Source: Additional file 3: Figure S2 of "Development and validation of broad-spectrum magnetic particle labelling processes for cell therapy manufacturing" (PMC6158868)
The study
The authors incubate several cultured cell types, including human mesenchymal stromal cells, neural progenitors and iPS-derived cardiomyocytes, with fluorescently tagged magnetic particles (500 or 1000 nm), and test particle uptake, cell viability and cell function.

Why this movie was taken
It accompanies the tests of how cardiomyocytes tolerate labelling. It shows one cluster of living human cardiomyocytes in culture, filmed by fluorescence in a single panel framed by a black border on a white page. Green is Calcein AM, a dye that becomes fluorescent inside living cells; it marks live cells and is not a calcium sensor. Red is the fluorescent magnetic particles (SiMAG). The caption refers to real-time imaging, but the frame interval, duration, scale, particle size and particle dose of this movie are not given, and no clock or scale bar is visible in the frames supplied.

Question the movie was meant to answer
Where are the particles in relation to the cells, and what movement, if any, do the cells and the particles show over time?

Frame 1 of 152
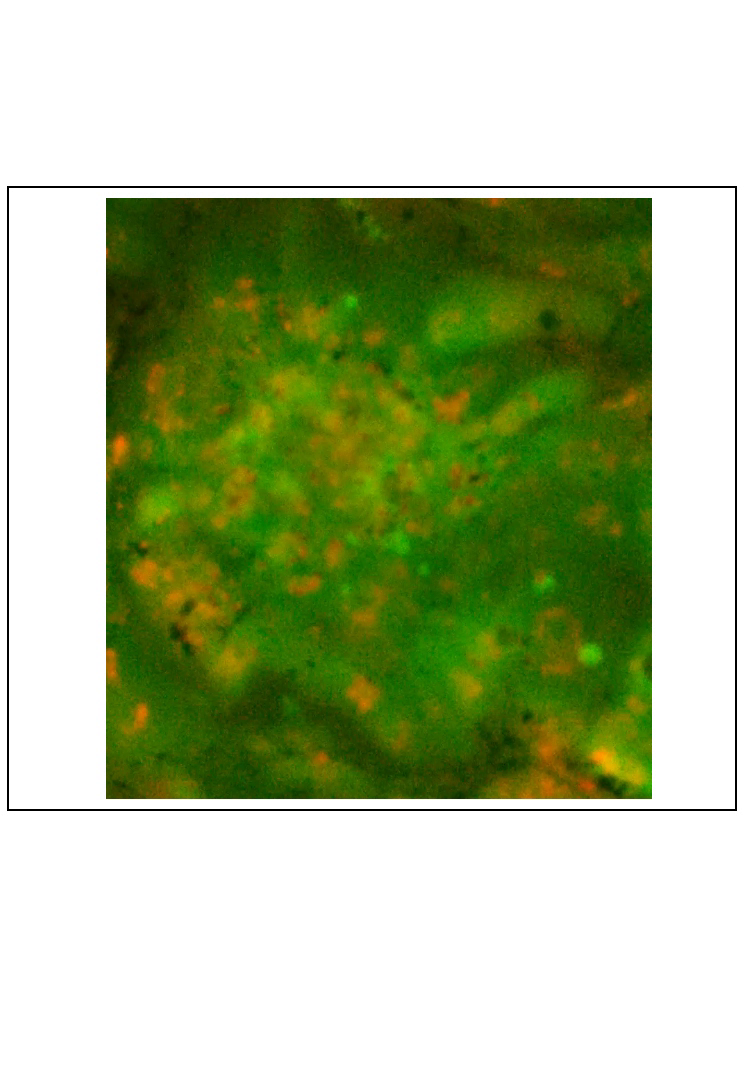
These human cardiomyocytes form a multilayered cluster, and the experiment asks whether they stay alive and keep working while carrying magnetic particles. Living cells cleave Calcein AM with their esterases and hold the fluorescent product behind an intact membrane, so calcein reports viability, not calcium. Cardiomyocytes in culture commonly beat on their own: each action potential lets calcium in, the sarcomeres shorten, and gap junctions pass the excitation on so that neighbours contract together. Particles of this size usually enter by endocytosis and collect in vesicles, often near the nucleus. If they are inside or firmly attached, they should be carried along with any contraction; loose ones should drift independently.

At this moment most of the cluster is alive, since calcein fills its dense core and the elongated cells extending from one side. SiMAG signal lies as many separate clumps over and among these cells, heavier at some margins, with one ring-like group that could outline a cell or surround a nucleus. The clumps are far from evenly spread, which fits particles gathered in vesicles but also aggregates stuck to the surface; out-of-focus light from this thick cluster prevents telling them apart. The small, round calcein-bright bodies are probably rounded cells or fragments. Whether the cluster beats cannot be judged from one frame.

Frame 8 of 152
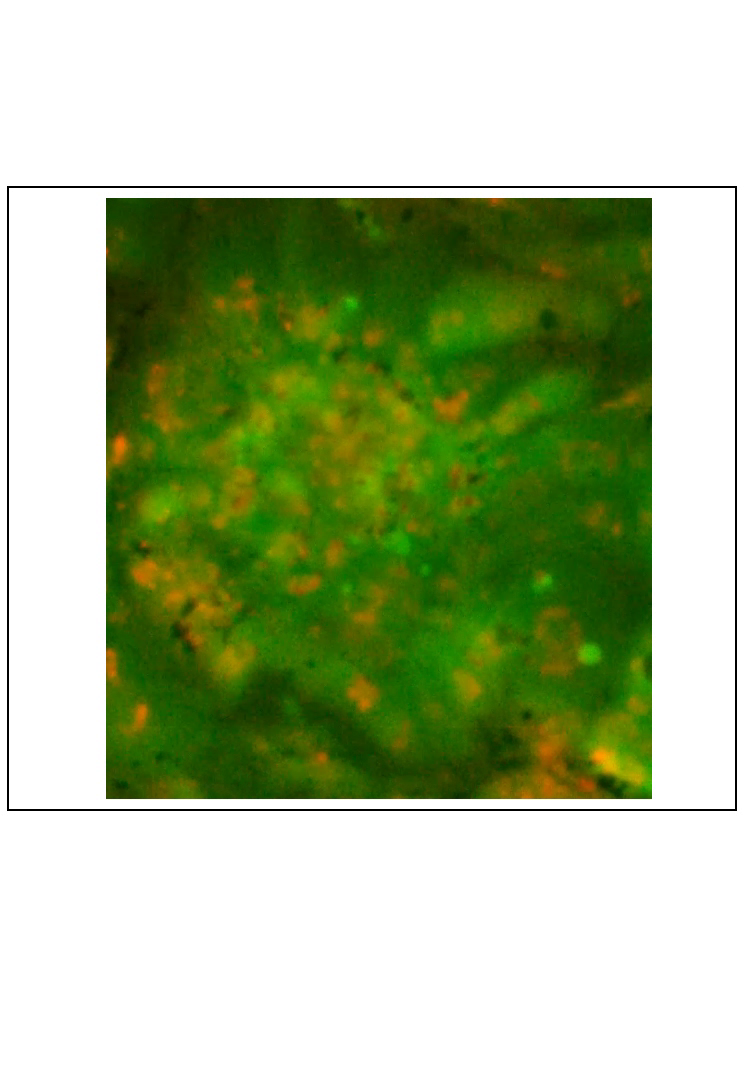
The calcein-filled cells are beginning to contract. On the clump-rich flank, opposite the elongated cells, they and the dark gaps between them slide toward the core by roughly a fifth of a round body's width, and cells on the other sides edge inward too, though less. Movement from several sides toward one point is not stage drift; it fits cardiomyocytes shortening after an action potential and pulling on their neighbours, although no voltage or calcium is recorded.

The SiMAG clumps do not yet move with them. Taken literally, the cells would be sliding past the particles, but the dark gaps also appear in the SiMAG signal, where they stay put, and one gap cannot be in two places. The two dyes were therefore probably not recorded at the same instant, and this mismatch says nothing about attachment. The clumps keep their arrangement, which argues against free drift in the medium. The cells hold their calcein; the smoother texture is image encoding.

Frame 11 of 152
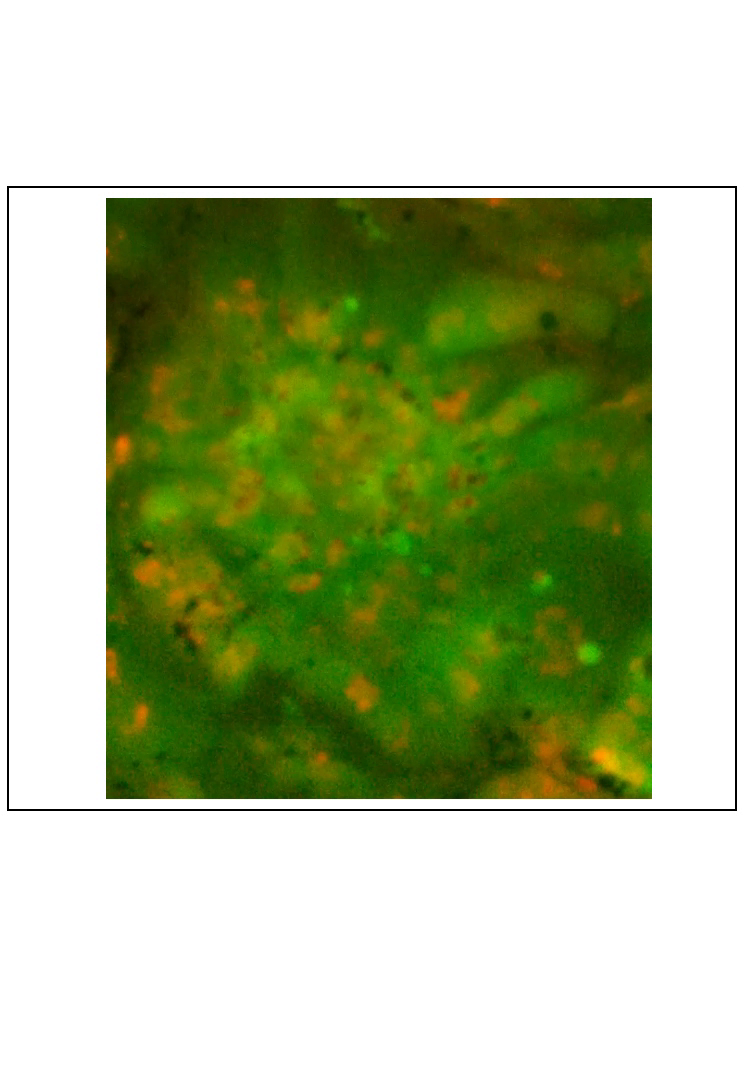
The whole cluster is now contracting toward its core, and the SiMAG clumps have joined the movement. On the clump-rich flank the large clump, the ring-like clump and the elongated clump beside the core all travel inward, the elongated one by about a quarter of a round body's width, while calcein-filled cells there go a little further. Clumps on the other sides also move toward the core, some two to three times less, and the ring-like group near the brightest round body hardly shifts. Such converging motion cannot be stage drift. It is what coupled cardiomyocytes shortening together would produce, with the clump-rich flank either pulled harder or anchored less firmly.

The clumps follow the same inward direction as the cells beside them and keep their neighbours, so they are probably mechanically held, but particles in vesicles and particles on the membrane would both ride along. Details soften across the whole field, including far from this flank, which points to image encoding rather than cells bulging out of focus. One inward stroke is not yet a beat. Calcein is retained.

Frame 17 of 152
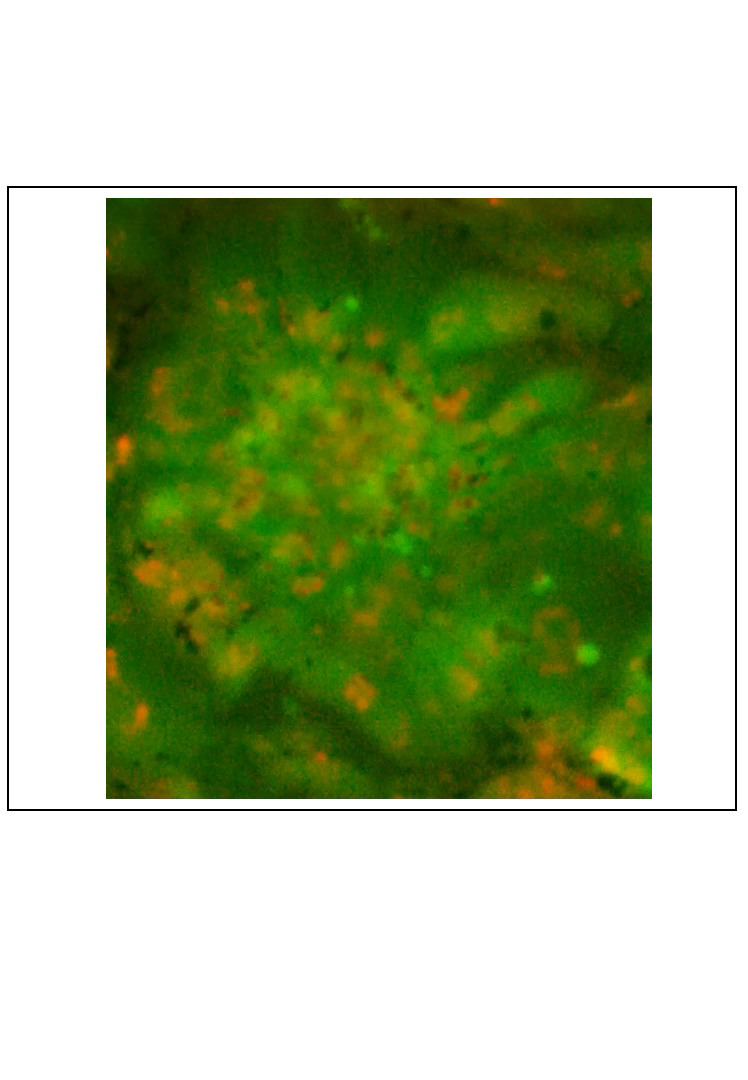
The contraction reaches its peak in this interval and then begins to ease. By frame 14 the clump-rich flank has moved about twice as far inward as at frame 11: the elongated SiMAG clump beside the core is displaced by about half a round body's width, the large edge clump by about a quarter. The other sides also draw in to their furthest point, at roughly a third of that flank's movement. At frame 17 the SiMAG clumps have slipped back by about a quarter, so relaxation has started, probably as calcium is pumped back into the sarcoplasmic reticulum and crossbridges detach. The calcein-filled cells are still nearly fully drawn in.

The core compacts as the flanks converge. Its area shrinks by about 7 per cent at the peak, and its calcein is about 5 per cent brighter than in the relaxed cluster, which would fit more dye-filled cell per unit area; calcein does not sense calcium. SiMAG clumps and cells reach similar peak displacements in the same places and no clump breaks away, good evidence that the clumps are held by the tissue. Membranes remain intact enough to keep the dye.

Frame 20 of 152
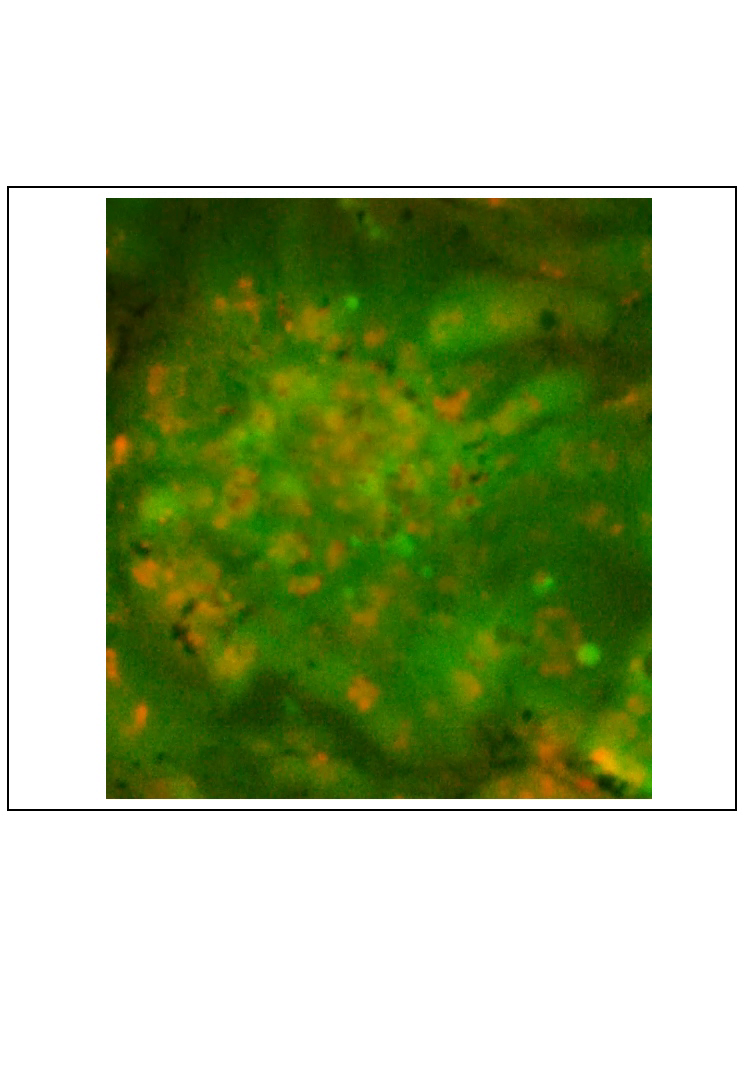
The cluster is relaxing: cells and SiMAG clumps that had converged on the core swing back outward, fastest on the clump-rich flank. There the clumps complete most of their return, keeping only about an eighth of their peak displacement, and the clumps on the other sides, including the ring-like group near the brightest round body, retreat by a smaller amount in their own outward directions. Inward convergence followed by recoil on every side is one cardiomyocyte twitch: crossbridges detach as cytosolic calcium falls, and stretched matrix and cells pull the tissue open again. Slow remodelling would not reverse along the same path.

The calcein-filled cells have returned only about half way. The dark gaps again sit at different places in the two signals, so this delay more likely reflects how the channels were recorded than particles outrunning their cells. SiMAG clumps retrace their paths and keep their neighbours through both strokes, so they are mechanically held; inside versus surface remains unresolved. The core's calcein dims slightly as it spreads, without the loss expected from ruptured membranes.

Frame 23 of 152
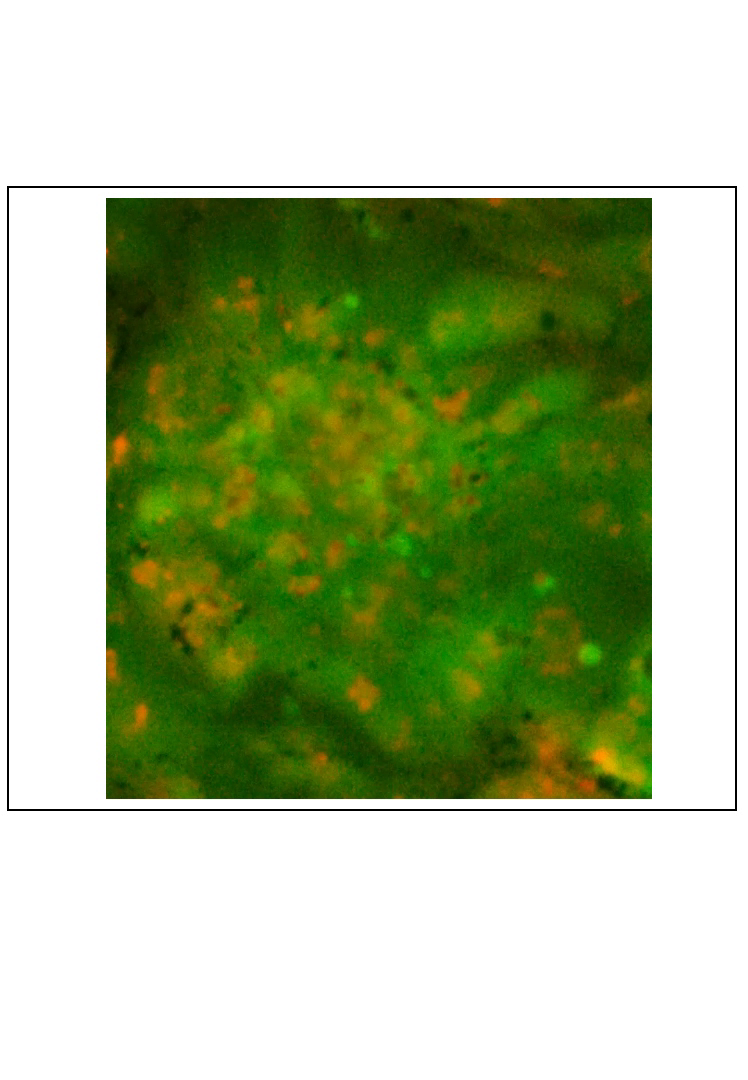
The cluster is finishing its relaxation. SiMAG clumps on the clump-rich flank creep through the last small part of their return and are almost at their starting positions, while the calcein-filled cells and the dark gaps still move visibly outward, covering most of the distance that remained. The cells on the other sides have stopped. A fast recoil with a slower tail fits muscle relaxation, in which the last crossbridges detach as calcium is cleared and stretched tissue eases back, although calcium is not measured here. In other human stem-cell-derived cardiomyocytes, too, relaxation usually takes longer than contraction (PMC3984432).

The core's calcein dims a little further as the tissue spreads, by about 1 per cent, which is too small and too closely tied to the movement to suggest leakage. The SiMAG clumps settle beside the same cells they started with, none left behind by the stroke.

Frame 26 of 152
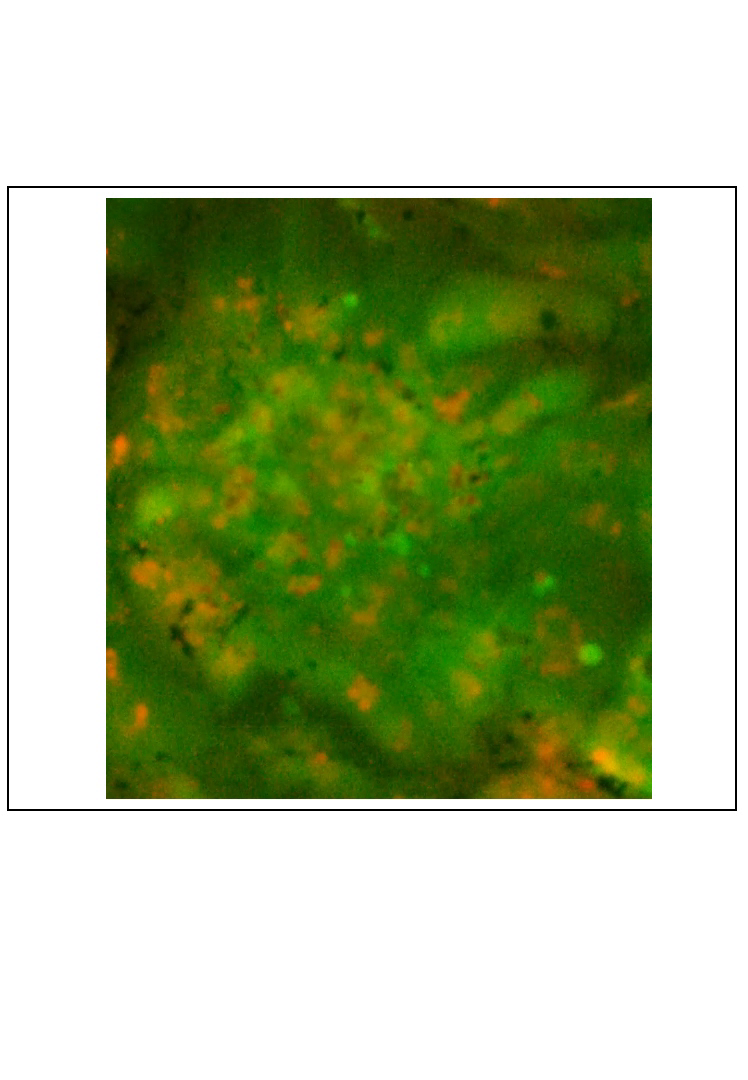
The cluster comes to rest. The calcein-filled cells on the clump-rich flank make the last slight outward movement, after which cells, dark gaps and SiMAG clumps all lie still, and no second contraction appears. This fits the pause between twitches, when the membrane is repolarised and resting calcium is too low to engage many crossbridges; neither voltage nor calcium is reported, and without a known frame interval the pause gives no rate.

The clumps return to within a very small distance of where they lay before the stroke, on every side. The tissue has therefore behaved elastically, and the twitch has left no lasting rearrangement of particles relative to cells. Whether the clumps are inside or on the surface is still open. The cells keep their calcein.

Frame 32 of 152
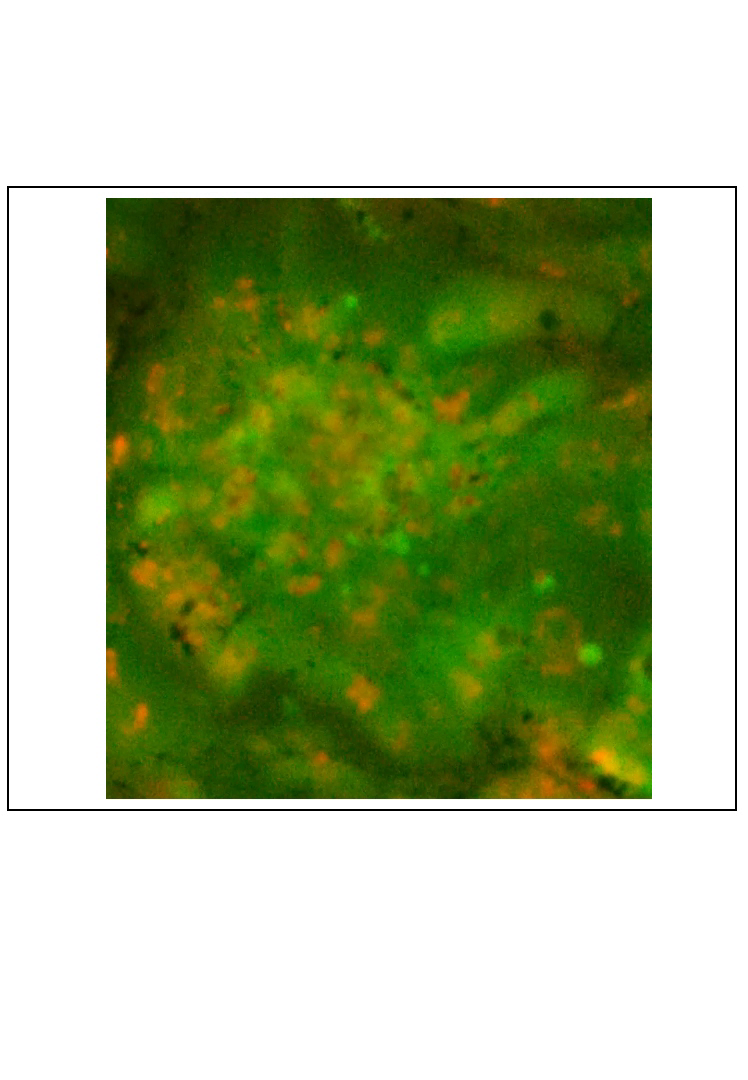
The cluster stays relaxed through frame 31, the end of the recorded twitch, and then the clip starts again: frame 32 is the same image as frame 1, down to its grain. Up to that restart nothing contracts, and SiMAG clumps and calcein-filled cells hold their resting positions.

At the restart the calcein-filled cells on the clump-rich flank jump slightly toward the core and the core's calcein brightens by about 3 per cent, while the SiMAG clumps do not move. The jump shows that in the opening image the calcein-filled tissue is already slightly drawn in, so the first picture catches the start of the contraction rather than full rest. It is not a new calcium transient, which calcein could not report, nor a second beat. The length of the pause between beats is lost at the cut.

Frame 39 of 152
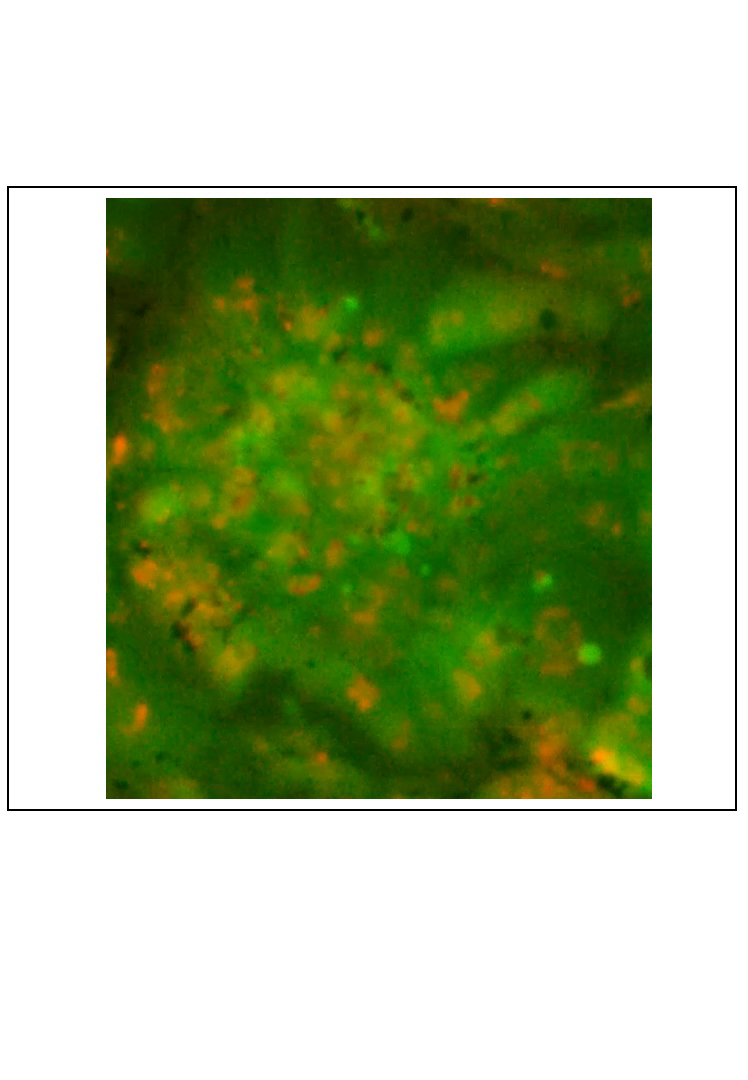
The cluster shows the first contraction again rather than a new one: the images from frame 32 to frame 39 are those of frames 1 to 8. The calcein-filled cells and dark gaps on the clump-rich flank move toward the core, and cells on the other sides edge inward, while the SiMAG clumps have not yet shifted. The movement is real shortening, but it is the same shortening already described.

Because the recording is repeated, this stretch cannot show that the cardiomyocytes fired a second action potential, nor that calcein was kept for any longer. It also cannot test the delay between cells and particles independently.

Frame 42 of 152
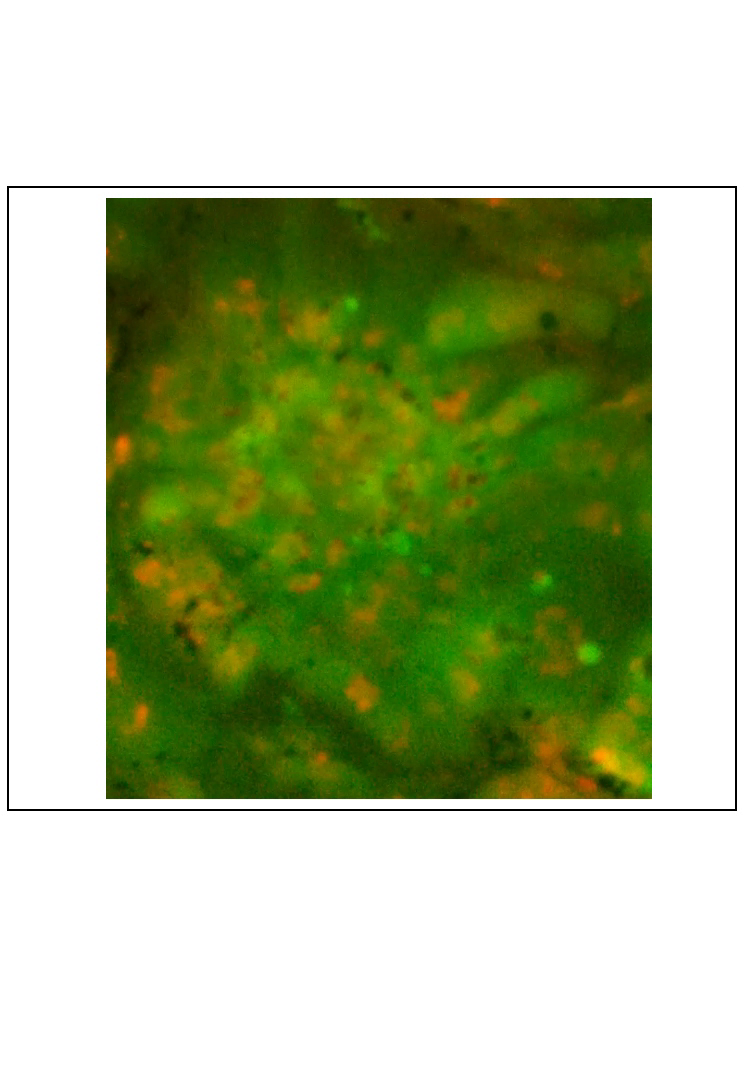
The clump-rich flank and, less strongly, the rest of the cluster are drawn toward the core, exactly as between frames 8 and 11, because these are the same images. SiMAG clumps join the cells in moving inward, the elongated clump beside the core furthest among those followed on that flank. This is the replayed first stroke, so it does not show recurrent twitching and gives no second action potential to count.

The softening of detail that accompanies the stroke also recurs because the images recur; its match to the movement is no evidence that the cells change height. The clumps' shared path with the cells was already established and is neither strengthened nor weakened here.

